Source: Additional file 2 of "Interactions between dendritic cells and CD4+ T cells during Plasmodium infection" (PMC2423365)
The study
The authors use a mouse malaria model (Plasmodium yoelii) to examine how dendritic cells present antigen to naïve CD4+ T cells and make contact with them.

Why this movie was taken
Dendritic cells grown from BALB/c mouse bone marrow were pre-incubated with red blood cells, either P. yoelii-infected (Additional file 2) or uninfected (control, Additional file 1), then loaded with OVA peptide 323–339. Naïve DO11.10 T cells, which recognise this peptide, were added. Single panel, greyscale transmitted light, no fluorescent marker, 60× oil objective, 37°C. The methods give one image every 10 s for 20 min, starting one minute after T cells were added; this file has 100 frames. No clock, scale bar or cell labels are visible in the frames supplied.

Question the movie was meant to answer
How do the dendritic cell and T cells behave towards each other, do they touch, in what way and for how long?

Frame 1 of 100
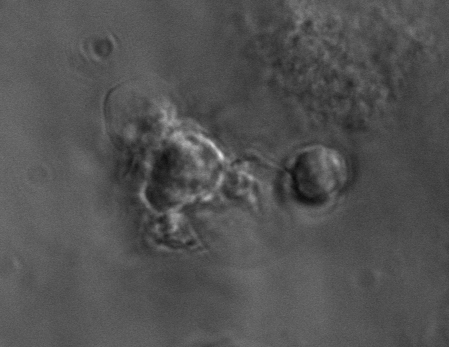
The scene pairs an antigen-presenting cell with its likely responder. The large, irregular cell with a granular body and ruffled membrane lobes is almost certainly the dendritic cell, and the smaller, smooth, round cell beside it is probably a naïve DO11.10 T cell. No marker confirms either identity.

Dendritic cells display peptide on MHC class II, here OVA 323–339, and use actin-driven veils and dendrites to sample their surroundings. From other work, a T cell whose receptor is engaged can stop, flatten and build an immunological synapse, held by adhesion molecules such as LFA-1 and ICAM-1, or keep crawling over the stimulus in a motile contact called a kinapse; resting CD4+ T cells on stimulatory surfaces spend more time in the motile mode [PMC5775504]. The movie asks which kind of contact forms and how long it lasts, probably with a dendritic cell already exposed to *P. yoelii*-infected red cells.

At the start the dendritic cell is spread into several protrusions, including a folded lobe pointing toward the T cell. A fine strand runs from this side to the T cell's edge, so the two may already be tethered, though one frame cannot show whether it adheres or which cell made it. The T cell remains round and separated by a gap, with no broad synapse. The thin, clear bulge on the dendritic cell's far side could be a veil, a bleb or another cell out of focus.

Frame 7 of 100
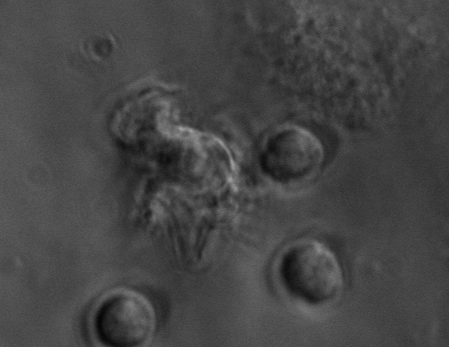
The dendritic cell sweeps its neighbourhood with actin-driven veils and makes a first, brief contact with the T cell. Within 10–20 s it spreads a thin sheet from the side facing the T cell. The T cell moves inward by about two-thirds of its diameter, and the sheet's edge lies against it for roughly 30–40 s; a small point then forms on the T cell where they meet, suggesting adhesion under tension. The sheet folds back into ruffles, leaving a few stiff ribs, and by the end the T cell has rounded up with a narrow gap restored. This looks like probing rather than a stable synapse, although fine strands may still bridge the gap.

Two more round cells, probably T cells, enter and approach. They share a direction, so drift or settling could carry them as easily as crawling; nothing here demonstrates chemoattraction. One stays smooth and round, while the other is briefly uneven with a small corner, so its cortex is already active without clear polarity.

The clear bulge on the dendritic cell's far side has curled into a thick ruffle, which favours a veil over a bleb or separate cell.

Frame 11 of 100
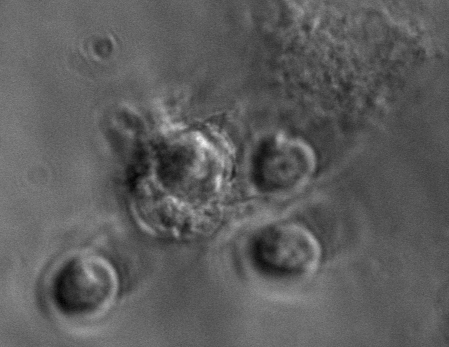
The dendritic cell is pulling in one set of veils while keeping its fine reach toward the T cells. Over about 40 s, the ribbed sheet between the two lower T cells buckles at its tip, folds back and shortens into a compact, ruffled lobe, and the far-side ruffle breaks up too. Actin disassembly and actomyosin contraction probably drive this recycling of the probing surface. A focus shift in the last frame exaggerates how rounded the cell looks.

The second T cell comes closer, and faint straight strands extend from the dendritic cell toward it, possibly retraction fibres or thin dendrites; attachment is not clear. The third T cell shifts the same way but passes alongside the dendritic cell, which favours shared drift over attraction. The first T cell instead edges slightly toward the dendritic cell, so it may be loosely held. Its outline and the second T cell's become a little uneven, but neither has flattened into a broad synapse.

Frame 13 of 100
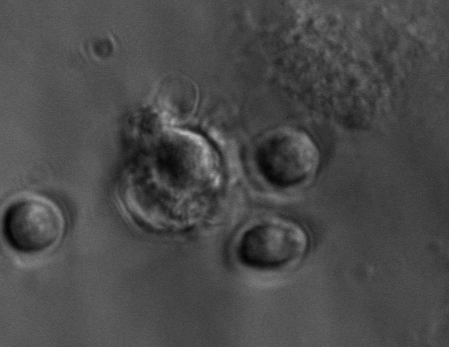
The two T cells beside the dendritic cell stay put while the third is carried off past it, so the near pair may be loosely held by fine membrane or simply settled there. The third T cell barely moves at first, then jumps by more than its own diameter in the last step. That is too fast for T-cell crawling if the step is really 10 s, and it stays round with no leading edge, so flow or a gap in the recording is likelier. Focus and lighting change in the same step.

The dendritic cell keeps remodelling its surface. Its ruffled lobe between the near T cells is no longer distinct, and a clear, thin-edged dome stands on its far side, either a new veil or a bleb pushed out by internal pressure; refocusing may only have revealed it.

The first T cell is now smooth and round, so its earlier unevenness was not lasting polarisation. The second is more oval, perhaps starting to polarise, but neither shows a broad synapse.

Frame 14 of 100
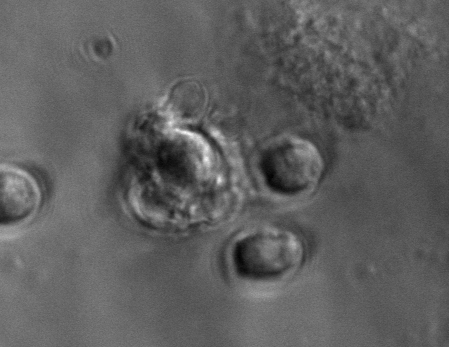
The dendritic cell is shifting its membrane activity toward the two near T cells, while the third T cell leaves without engaging. A rounded lobe now swells from the dendritic cell's lower flank into the space between the pair, while its opposite edge draws in slightly. Local actin protrusion probably drives this, though nothing shows that the T cells direct it, and refocusing in this step sharpens a haze already present there. A ruffled fringe still reaches close to the first T cell, but a narrow gap or only fine contact remains.

The dome on the far side becomes narrower and rounder, with a closed outline. That favours a bleb being reeled in by cortical actin and myosin, although a veil curling up could look similar.

The second T cell grows blockier, with one blunt end not clearly facing the dendritic cell, so its cortex is probably remodelling without forming a synapse. The first T cell is slightly angular. The third moves over half its diameter away and stays round, again favouring passive drift over crawling; fixed debris rules out a stage shift.

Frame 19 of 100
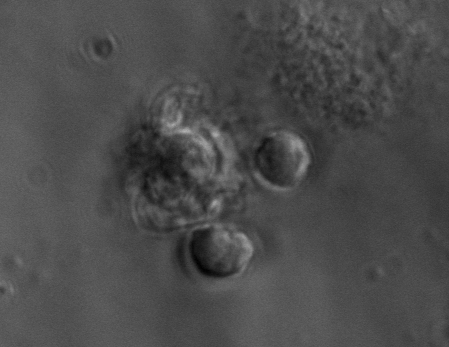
The second T cell has polarised and closed on the dendritic cell, making the closest contact since the first T cell's brief touch. It first pushes a rounded lobe toward the first T cell with little net movement, then, over the last two steps, shifts about 0.9 of its diameter to lie against the dendritic cell's lower edge. Its broad body leads and the lobe trails like a uropod, so actomyosin-driven crawling is likely. Flow may help it, though: a loose clump of debris streams past in roughly the same direction, by more than a cell diameter in 10 s, while the T cell moves more slowly. The first T cell barely moves, perhaps because it is held, and a pull from the dendritic cell's membrane on the second remains possible.

The dendritic cell meets it with an active edge: a ruffle reaches between the T cells, curls over, and ends as a thin margin along the second T cell. This is not yet a proven synapse.

The far-side dome opens into folds, favouring a veil over the bleb I suggested earlier. The third T cell has left view, while the first stays round, without broad contact.

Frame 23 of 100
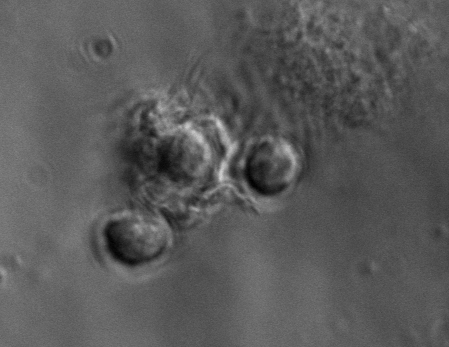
The second T cell moves along the dendritic cell rather than stopping on it, so its contact is a mobile one and not a stable synapse. Over about 40 s it draws in its trailing lobe, elongates, narrows to a blunt front and travels roughly 1.7 of its own diameters along the dendritic cell's lower flank. That is near 18 µm/min if it is a typical small lymphocyte, brisk but plausible for actomyosin-driven crawling. The changing shape argues that the cell is active, but it moves the way loose debris has just been carried, so flow probably adds to its speed. Its rear stays close to the dendritic cell's ruffles, and it ends more oval beside them.

The dendritic cell folds away the broad sheet it had on that flank and sharpens its edge toward the first T cell, where a stiff ridge buckles outward and a thin fringe reaches beneath that cell's border. The first T cell edges closer, perhaps pulled by fine attachments, though loose particles shift slightly the same way. It stays round, with no flattened interface.

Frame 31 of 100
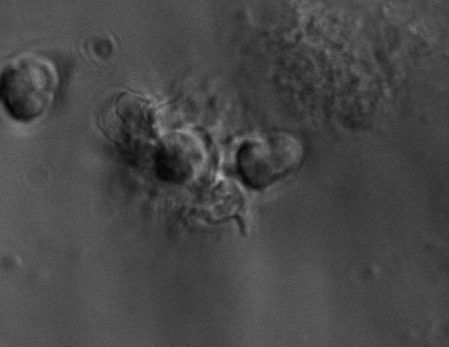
The second T cell disengages after scanning the dendritic cell, so their meeting stays brief and mobile. It curves around the dendritic cell's far flank, covering about three and a half of its own diameters in roughly 80 s, and ends well clear of it. It keeps changing outline, which fits active crawling, but its early steps reach about 0.7 of a diameter in 10 s, near 30 µm/min for a typical small lymphocyte. That is fast for crawling, and an out-of-focus body seen for a single frame also points to moving fluid, so flow probably contributes before the cell slows. The dendritic cell pushes a ribbed veil and a thin curved margin toward it as it passes, then spreads that veil into a broad lobe, but a gap opens and no lasting tether holds them.

The first T cell now polarises in place: a bulge grows on its outer side until the cell is two-lobed, with its denser body nearest the dendritic cell. It edges slightly closer without clearly flattening at the interface. This could be a motile front preparing to leave or a uropod behind a developing contact; its next movement should distinguish them.

Beneath it, the dendritic cell's thin sheet spreads, then crumples into a ruffled lobe with one stiff, kinked rib, more probing than stable adhesion.

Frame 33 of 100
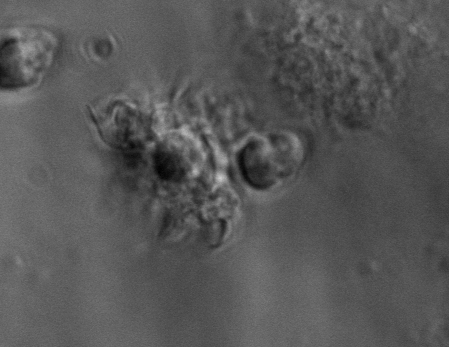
The second T cell is now leaving rather than being held, which strengthens the view that its meeting with the dendritic cell was a passing scan. In about 20 s it moves roughly half its diameter farther along its outward path and partly out of view, changing from rounded to flatter and more angular. The reshaping favours crawling; settled debris stays put, which excludes a stage shift but not flow carrying a loosely attached cell.

The dendritic cell keeps searching where the T cell has been. Its far-side veil straightens into a stiff, pointed margin standing outward, probably an actin-rich fold seen edge-on, but it does not reach the T cell. On the lower flank, the ruffled lobe spreads outward again and its kinked rib curls into a hook. Extension on both flanks suggests general sampling rather than a directed response.

The first T cell stays two-lobed, with a clearer cleft between the lobes, yet it neither departs nor closes the narrow gap. Its polarity has persisted, but whether the outer lobe is a front or a uropod is still open.

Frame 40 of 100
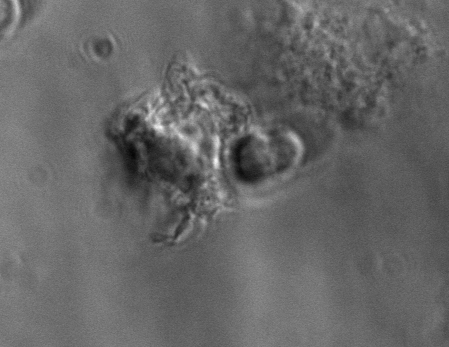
The first T cell stays beside the dendritic cell while the second crawls almost out of view, so the two meetings are diverging. Over about 70 s the first T cell keeps its two lobes, though their cleft briefly shallows, and its dense body shifts slightly toward the dendritic cell. That makes imminent departure less likely and modestly favours the outer lobe as a uropod, the trailing pole of a T cell facing its partner.

The dendritic cell redistributes its probing membrane. Its pointed far-side veil crumples into a compact edge, and the lower hook curls into a cup before a narrow, stiff process replaces it. A broad, folded veil now reaches the T cell's near shoulder, although a focus change in the last two frames may have revealed it rather than caught it forming. Below that shoulder a narrow gap persists, so contact is probably local, not a broad synapse. A faint thin sheet beyond the T cell's outer lobe could belong to either cell; if it is a T-cell lamella, that lobe would be a front instead.

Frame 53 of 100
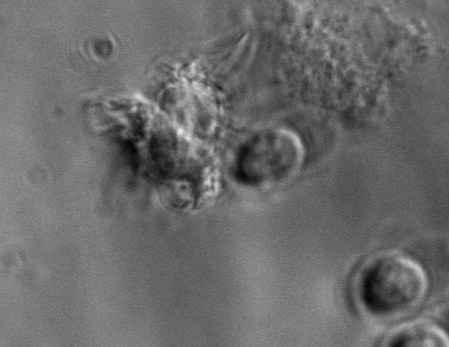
The first T cell gives up its two-lobed shape without leaving the dendritic cell, so that polarity was reversible. Its cleft fills within about 20 s, reopens slightly at 50–60 s, and is gone again by 70 s, leaving a single oval, probably as cortical tension evens out. Its small back-and-forth shifts bring no net travel, and this weakens both the front and uropod readings. The faint crescent beyond it was probably not a lamella, since a similar one flanks a newly arrived cell and may be optical.

The dendritic cell keeps a fold close to this T cell's near shoulder, apparently touching it at times, for about a minute and a half; then the fold thins to fine, granular strands. Elsewhere a narrow gap remains, so local tethering is possible but a synapse is not evident. It also retracts its lower process, then late in the interval extends a ruffled lobe on its far side and stiff, fine projections from its upper flank. This suggests actin is redeployed around the cell without clear bias toward the T cell.

The second T cell has gone. Two round, probable T cells enter below; one moves about a diameter in 20 s without visible polarity, while a loose particle streams broadly the same way by about three diameters in 10 s. This favours drift.

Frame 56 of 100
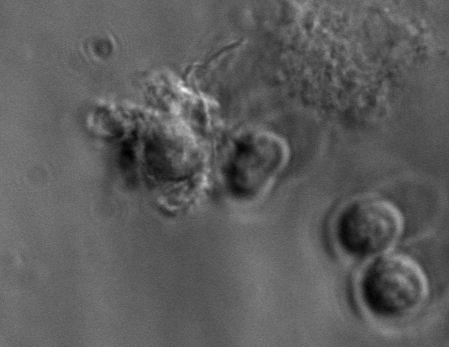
The first T cell follows the dendritic cell's edge as that edge draws back, so the two may be tethered. It keeps its oval form for about 20 s, then in the last step its near side shifts inward by about a fifth of its diameter and the cell becomes wedge-shaped. The dendritic cell's facing margin retreats by nearly as much in the same step, so the gap between the bodies stays roughly as narrow as before. The T cell's longer, slightly indented side now faces the dendritic cell, and fine granular membrane meets its upper shoulder. Its cortex is probably remodelling around local adhesion there, but one step cannot show that this lasts, and no closed, flattened interface is evident.

The two newcomers move toward this pair by about a diameter over 30 s, slowing at the end. They stay round at nearly fixed spacing, so flow carrying a loosely joined doublet fits better than crawling. That drift may also have nudged the first T cell, but would not easily explain its new shape.

The dendritic cell crumples its lower lobe and gathers its upper ribs into one kinked process, which points away from the T cells.

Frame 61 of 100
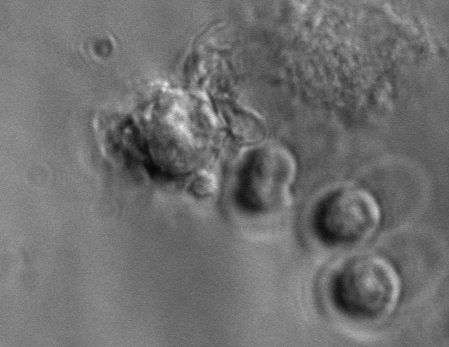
The first T cell's wedge-shaped approach does not mature into a synapse. Within about 10 s its wedge begins to relax into an upright oval, and over 50 s it slides along the dendritic cell and back outward by about a third of its diameter. The dendritic cell's facing margin creeps outward with it, so the narrow gap between the bodies widens only slightly, while a fine fold bridges to the T cell's upper shoulder for most of this time. Moving in and out together fits a local tether, though shared drift could contribute. A notch then deepens on the T cell's outer side, so its cortex is contracting unevenly again, without a clear crawling front.

The dendritic cell fans its kinked upper process into curved ribs, and a thin, looped veil now reaches the top of the T cell. Faint arcs there beforehand suggest real spreading, though refocusing in the last step sharpens it. Its lower lobe shrinks to a small knob. Contact thus continues as local membrane probing.

The two newcomers drift nearer by under half a diameter, staying round, but a gap opens between them. This weakens my suggestion of a joined doublet; they probably only lay close together.

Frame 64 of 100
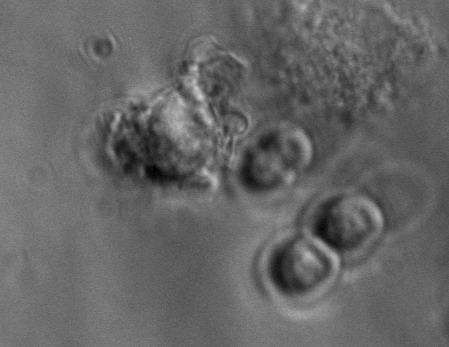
The lower newcomer now behaves like a motile T cell. In about 30 s it travels roughly one diameter around its neighbour, fastest in the first step, while the neighbour barely moves. They meet within 10 s, then share a straighter border, and the moving cell turns oval, then angular. Such independent movement and reshaping weaken my earlier drift reading and suggest cortical actin remodelling, though rolling in local flow remains possible. This is T cell–T cell contact, probably incidental and not antigen presentation.

The first T cell rebuilds its two-lobed form, its notch sharpening as an outer lobe tilts away from the dendritic cell and its denser body stays nearer. It shifts about a third of its diameter along and slightly away, so it is loosening rather than building a synapse.

The dendritic cell withdraws the looped veil from that T cell's top into a smaller loop on thin ribs, probably by actin disassembly and contraction. Its upper ribs meanwhile spread into a broad, thin-edged veil, again moving its probing membrane elsewhere.

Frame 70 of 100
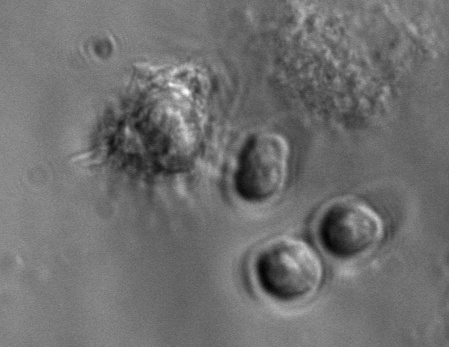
The first T cell turns end-on to the dendritic cell and then swings away from that position, so its contact is again brief. Over about 30 s it shifts inward by roughly a quarter of its diameter and stretches, until one narrow end meets the dendritic cell's granular fringe. This reverses the loosening I described earlier. Over the next 30 s its long axis rotates while its centre barely moves, and a gap remains as it ends upright. Cortical contraction with release of a polar attachment is probable, but tumbling could look similar.

The two newcomers stay pressed along a straight border for about 50 s, then part in one step, and the lower cell rounds up. Their flattened contact was therefore reversible adhesion. Flow may have helped, since the first T cell turns in the same step.

The dendritic cell crumples its looped veil and extends stiff projections on its far side. A focus change exaggerates the loss of its upper veil and may have revealed its lower fringe.

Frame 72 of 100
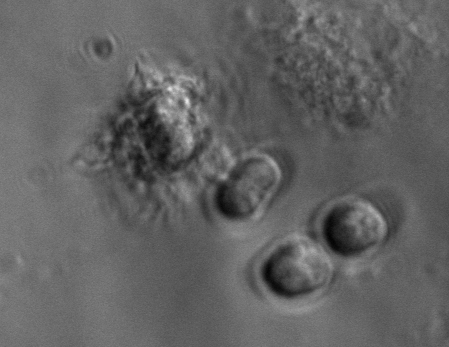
The first T cell regains contact with the dendritic cell, this time at a small point on its flank. It first slides along the dendritic cell by about a quarter of its length, then moves inward by a similar amount, tilting as it goes. Meanwhile the dendritic cell's granular fringe gathers into a lobe that reaches it. Where they meet, the T cell's side is indented and a fine strand or ridge touches the notch, suggesting local adhesion under tension or a cortical constriction. The interface is not broadly flattened, so this is not an evident synapse. Refocusing may sharpen the lobe, but not explain the T cell's approach.

The lower newcomer becomes oval and moves back toward its neighbour, narrowing their gap. As the first T cell moves the opposite way in the last step, uniform flow is unlikely; crawling or a membrane pull fits better.

The dendritic cell also broadens its stiff far-side projections into a ruffled veil, so its probing remains undirected.

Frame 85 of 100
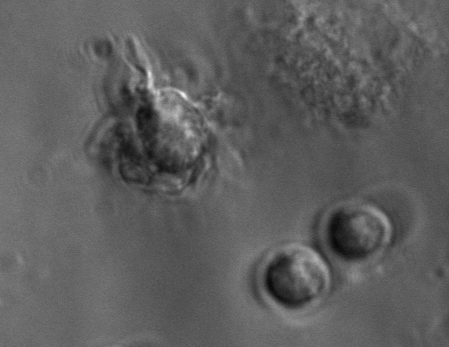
The first T cell finally leaves the dendritic cell, so even the longest association seen here did not mature into a synapse. It pulls off the dendritic cell's lobe within 20 s and slows. As it passes the lower newcomer their edges almost meet, and that cell then shows a blunt corner toward it, perhaps from a brief touch. A fine strand points from the dendritic cell to the first T cell's waist, possibly a last tether. It then speeds up, to about half a diameter in 10 s, passes beneath the dendritic cell and is out of view within about 130 s, having covered over three diameters. The newcomers barely shift meanwhile, which leans toward crawling, although settled cells can resist a flow that carries a loosened one. Its dense body leads and its clearer lobe trails at first, favouring the uropod reading, but later its axis turns across its path, so tumbling may contribute.

The dendritic cell extends thin veils on its lower flank as the T cell passes, without reaching it, then folds them into a compact margin. Its opposite side grows a long, stiff process, so probing stays undirected; refocusing partly sharpens its body.

The lower newcomer rounds up again beside its neighbour.

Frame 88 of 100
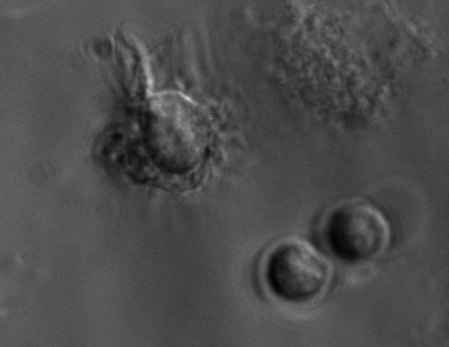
The dendritic cell keeps its membrane active with no T cell in contact, which suggests that its probing does not depend on continued T-cell touch. Over 30 s its long process lengthens by about a quarter of a T-cell diameter, bends at the tip and opens into a narrow, two-edged fold. This is probably an actin-supported veil seen partly edge-on rather than a simple dendrite. The flank facing the newcomers gains a clearer fringe of short, radiating projections, but these stay well short of them. On its opposite lower flank, the smooth veil crumples into granular folds. Slight refocusing may sharpen some of this, but not explain the process's growth.

The lower newcomer shifts slightly toward its neighbour and flattens on that side, briefly forming a blunt corner, while the neighbour stays round. Cortical remodelling around renewed, light T cell–T cell contact is likely, although a thin gap may remain. Neither cell shows a clear crawling front or approaches the dendritic cell.

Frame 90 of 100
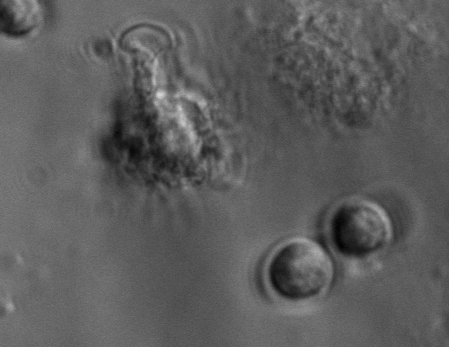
The dendritic cell unfolds the tip of its long process into a thin, rounded fan, still with no T cell touching it. The fan spreads to nearly a T-cell diameter mostly within the first 10 s, then keeps roughly that width. Local actin polymerisation probably opens the folded veil on its narrow, ribbed stalk, although its smooth, curved rim could also fit a pressure-driven bleb. A small looped margin also appears on the flank facing the newcomers, but remains well short of them. Refocusing sharpens both edges and blurs the cell body, so its lost outline is not evidence of collapse.

The lower newcomer loses its flattened side and becomes round within about 10 s while staying beside its neighbour. Its cortical deformation was therefore reversible.

Another round, probable T cell enters beyond the process, moving about half its diameter in 10 s. Drift or fast crawling could carry it, and it cannot be identified as a returning cell.

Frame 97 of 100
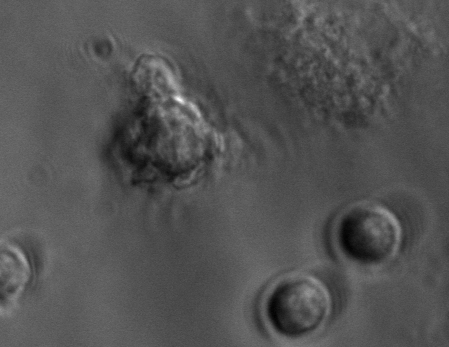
The dendritic cell reels in its long process, with no T cell near it. The fan narrows and curls from the start, then crumples into granular folds on a shortening stalk. Over about 70 s the tip draws in by roughly half a T-cell diameter, leaving a blunt, ruffled lobe on the body. Actin disassembly with myosin-driven contraction probably recycles this membrane, and the folding favours a veil over the bleb I considered. Clearer ruffles on the lower flank partly reflect focus.

The lower newcomer bulges toward its neighbour within 10 s and briefly forms a blunt point, probably renewed adhesion or probing. It rounds up, then separates in the last 20 s, opening a gap of over half a diameter, while its neighbour barely shifts. Their contact is again transient.

The newest T cell, partly out of view, passes along the far side of the field, covering about four diameters without approaching the dendritic cell. Its outline changes, but that fast, steady course in the separating cell's final direction favours flow, possibly combined with crawling.

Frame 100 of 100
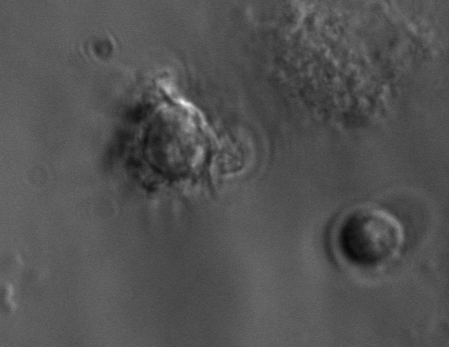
The movie ends with the dendritic cell still probing and no T cell touching it. Within about 20 s its blunt upper lobe collapses to a small tuft, while a ruffled lobe about half a T-cell diameter wide spreads from the flank facing the remaining newcomer. Actin disassembly at one site and assembly at another would explain this. Faint membrane was already there and refocusing sharpens it, so some of the growth is apparent. The lobe stops more than a T-cell diameter short.

The lower newcomer and the newest T cell move about three-quarters of a diameter broadly the same way in the first 10 s, and both leave view by the end. Similar motion of two well-separated cells strengthens the flow reading. The other newcomer barely shifts, so it is probably adhering to the substrate.

Across the movie, the contacts seen were brief, local or mobile, with no evident lasting synapse. Without the control, this cannot be attributed to *P. yoelii*; nor can a single dendritic cell show what is typical.

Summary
Dendritic cells search for T cells with actin-driven veils and ruffles. A T cell that recognises the displayed peptide can stop and build a synapse, or keep moving in a motile contact, the kinapse [PMC5775504]. Here one probable dendritic cell remodelled its surface throughout, while T cells met it only loosely. Times assume 10 s per frame from the movie's start; a possible gap near frame 12 would make later times longer.

Within the first minute a veil lay against the first T cell for about 30–40 s. A second T cell polarised and reached the dendritic cell at 3 min, moved along its flank and was clear of it by 5 min. The first stayed nearby for about 12 min, switching between round, oval and two-lobed forms. The dendritic cell touched it locally: a fold at its shoulder from about 6 min 20 s, fine strands near 9 min, when the T cell moved in and out with the dendritic cell's edge, an end-on meeting near 11 min and a point contact at 11 min 50 s. It then pulled off and was out of view by 14 min.

Two newcomers touched each other reversibly without reaching the dendritic cell. Loose particles streamed through the field at up to one to three cell diameters in 10 s, so flow probably helped move some T cells. At 16 min 30 s the dendritic cell was still probing, alone.

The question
The movie answers partly. The cells do appear to touch, but in brief, local or moving ways: a veil touch (frames 2–6), a mobile contact along the flank (frames 19–23), a fold at the shoulder (about frames 40–48) and strand, end-on or point contacts (frames 56–60, 67 and 72). Each lasted from tens of seconds to roughly a minute or two. The first T cell's 12 min stay was mostly proximity, perhaps with fine tethers. No broad, lasting synapse is evident. In another mouse co-culture, of graft-reactive T cells, contacts of at least 500 s marked productive meetings [PMC4855688]; no clear contact here lasts that long, although motile contacts can also be durable [PMC5775504].

Focus changes and the lack of membrane or synapse markers leave true adhesion uncertain. In the paper's companion movie a small cell touches a large rounded one for about the first 40 s, then stays beside it with a gap, but neither file's condition is certain. Infection effects therefore cannot be judged. One dendritic cell cannot show what is typical, and later, longer contacts could be missed.

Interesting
1. The dendritic cell kept extending and folding veils after the first T cell left (frames 85–100). Probing may be intrinsic rather than sustained by T-cell contact. I am fairly confident of the persistence, less of the cause. Test: image LifeAct-labelled dendritic cells with and without T cells or peptide.

2. The first T cell repeatedly became two-lobed and relaxed beside the dendritic cell (frames 31–72), and near frames 55–61 it shifted in and out with the dendritic cell's edge. It may have been tethered and received adhesion or weak receptor signals insufficient for arrest, or been idling. The shape change is clear; its meaning is a guess. Test: image calcium, actin and a uropod marker, varying peptide dose and blocking LFA-1.

3. The two newcomers formed a straight shared border for about 50 s, then parted (frames 64–70), and the lower one later deformed toward its neighbour again. Transient T cell–T cell adhesion is moderately likely, but flow or crowding could contribute. Test: label membranes, control flow and block LFA-1.

